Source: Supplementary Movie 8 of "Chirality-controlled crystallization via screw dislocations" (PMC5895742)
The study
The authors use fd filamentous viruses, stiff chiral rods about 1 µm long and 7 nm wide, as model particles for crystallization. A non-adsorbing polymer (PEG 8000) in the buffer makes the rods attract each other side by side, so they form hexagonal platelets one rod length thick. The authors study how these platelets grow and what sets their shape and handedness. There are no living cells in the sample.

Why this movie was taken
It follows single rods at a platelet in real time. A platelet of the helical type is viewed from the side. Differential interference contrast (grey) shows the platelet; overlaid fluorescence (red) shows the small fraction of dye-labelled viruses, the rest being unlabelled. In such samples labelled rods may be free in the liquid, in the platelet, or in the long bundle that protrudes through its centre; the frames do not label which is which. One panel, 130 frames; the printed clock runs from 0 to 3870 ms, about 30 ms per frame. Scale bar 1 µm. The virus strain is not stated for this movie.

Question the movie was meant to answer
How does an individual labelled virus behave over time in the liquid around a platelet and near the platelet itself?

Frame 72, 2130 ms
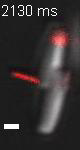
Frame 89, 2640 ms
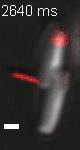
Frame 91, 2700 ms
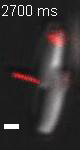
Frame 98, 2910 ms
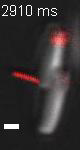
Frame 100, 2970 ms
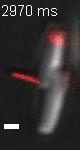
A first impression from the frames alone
A captured rod still creeps along the edge, sideways to its own length, with pauses. Frames: the label moves nearly 0.1 µm inward near 2000–2130 ms, pauses until about 3000 ms, then moves about 0.2 µm outward, mostly at 3240–3450 ms, with its total signal kept. These displacements exceed its scatter along the slab while paused. Knowledge: a rod at the rim has fewer neighbours than one inside, so its barrier to moving is lower. Inference: the edge rod may hop or roll between neighbouring sites, so incorporation may include a surface-diffusion step that lets rods search for kinks, as adatoms do on atomic crystals. Pauses and reversal suggest intermittent rather than smooth motion, but only one rod is seen. Travel around the curved rim, or a changing balance between two overlapping labels, could give a similar centroid shift.

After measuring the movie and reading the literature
Attached virus keeps shifting along platelet edge
In one recorded event, the glowing spot left by a dye-labelled virus that joined the rim of a virus crystal kept wandering sideways by 0.1 to 0.2 µm, as the paper's own caption says, but the spot holds two labels, so the movie cannot show how far one rod moved.

The test that matters most cannot be run: the rim spot holds two labels of one colour, so the path of a single rod is not available. There is also only one attachment event.

What is seen is still real. A labelled virus joins the rim of a helical platelet by about 1.6 s. The combined spot then moves about 0.11 µm inward, stays for about a second, and moves about 0.19 µm outward around frames 109-120, where it remains. Luma and red agree, as do odd and even frames. The slab as a whole drifts by about 0.04 px; its tip shifts by at most 0.75 px, against 2.9 px for the spot. The labelled rod in the bundle wanders ten times less.

Other edge labels do not do this. In Movie 1, 0 of 3 edge label positions move, and the label already at this rim showed no diffusion before the newcomer arrived. So the mobility belongs to this site after arrival, not to rims in general.

Several measurements count against "one creeping rod". Red on the inner flank falls to half its earlier level during the outward move, in luma too. A static old label fits badly from frame 101, and moving only the old label does better in 4 of 8 windows. Moving both helps, but the split changes between windows. The distance is therefore a centroid shift, and the diffusion coefficient, about 0.011 µm²/s (roughly 0.003-0.022 from track length alone), is only apparent.

The pauses are undecided. Four comparisons with Brownian tracks give p from 0.05 to 0.45; the plateau is slower than expected, p=0.017, but was chosen after looking.

The best explanation is a loosely held new rod moving sideways at the edge, probably while its neighbour also changes, perhaps with travel around the rim in depth: sharpness changes and the end is dim and wide. A search for kinks, fewer-neighbour barriers and final locking are untested.

The core is not new. The Movie 8 caption says the particle continues to diffuse slightly, normal to its long axis, and reads this as optimising its lattice position; Fig. 3b stops before it. PMC5658384 had already measured edge rods diffusing on crystalline virus membranes at 0.0186 µm²/s, with a nearly frozen interior. What remains is one rough number and the caution that two labels overlap. Two-colour tracking of fresh attachments on face-on platelets would settle it.

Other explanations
1. Changing mixture of two labels (old one moves, dims or leaves focus). For: inner flank drops below its pre-arrival level; only-old-label-moves beats only-new-rod-moves in 4 of 8 windows; old label's apparent width changed before arrival (1D sigma 4.6 to 8.5 px). Against as sole cause: it needs shifts of 6-10 px (0.4-0.7 µm), fits badly at 117-123 (rms about 11, against 6.0 when both move), and the old label showed no centroid diffusion before arrival. If it vanished outright, the new one would have to brighten to keep total red constant. Contributes: 0.7; sole cause: 0.25.
2. Travel around the curved rim in depth. For: amplitude tracks position (rho -0.79, frames 55-123); dim and wide at the end; with radius about 3.5 µm about 1.2 µm of arc gives 0.2 µm (my geometry, untested). Against: width correlation is weak and changes sign (0.43 in 55-100, -0.26 in 100-123); outermost yet defocused at the end; overlay saturates. Still edge diffusion. 0.35.
3. Intermittent hopping. For: slow plateau (p=0.017, post hoc), kurtosis p=0.05. Against: pause length, jump and range p=0.09-0.45; label mixing could mimic it. 0.25.
4. Drift, refocus or compression as sole cause. Whole-slab drift at most about 0.04 px, tip at most 0.75 px, against 2.9 px; luma agrees. 0.04; could matter for the 0.11 µm inward part, which is below one native pixel.
5. Loose, tethered or partly detached depletion-bound rod outside the lattice. Dyed rods insert poorly; fits the late outward, dimmer state. 0.3, overlaps the main explanation.

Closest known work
PMC5895742 (source, passages and supplements opened): states lateral diffusion after attachment, read as optimising lattice position; no numbers.
PMC5658384 (opened; Saikia et al. 2017), nearest independent paper: M13KO7 filamentous virus with PEG, crystalline one-rod-thick membrane, single labelled rods. Edge-bound rods diffuse along the edge (1.86e-2 µm²/s, while mobile), exchange by attachment and detachment with the solid; bulk 1.3e-6. Same: mobile edge, frozen interior, similar order of D. Differs: PEG 35k, membranes crystallised from a fluid with a tilted liquid edge, not faceted platelets, and not a rod just captured from solution. Left as new: only a rough D for one two-label spot after one capture.
PMC6868172 (keyword passages): atomic adatom growth; analogy only.
PMC7486387 (title and opening only): surface fluctuation of nanoparticle supracrystals.

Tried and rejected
Drift, tip motion, refocus, duplicates and chroma blocks as sole cause. Static old label plus one moving rod: poor from frame 101. Both labels moving: better in places but not unique. A mobile layer around the whole rim: not supported, as settled labels are still. Intermittency: mixed p values, undecided. Literature searches gave nothing closer than PMC5658384. Movies 3-7 not opened: captions describe z-stacks or growth kinetics. Could not be run: single-label or two-colour tracking, face-on view, PEG series.

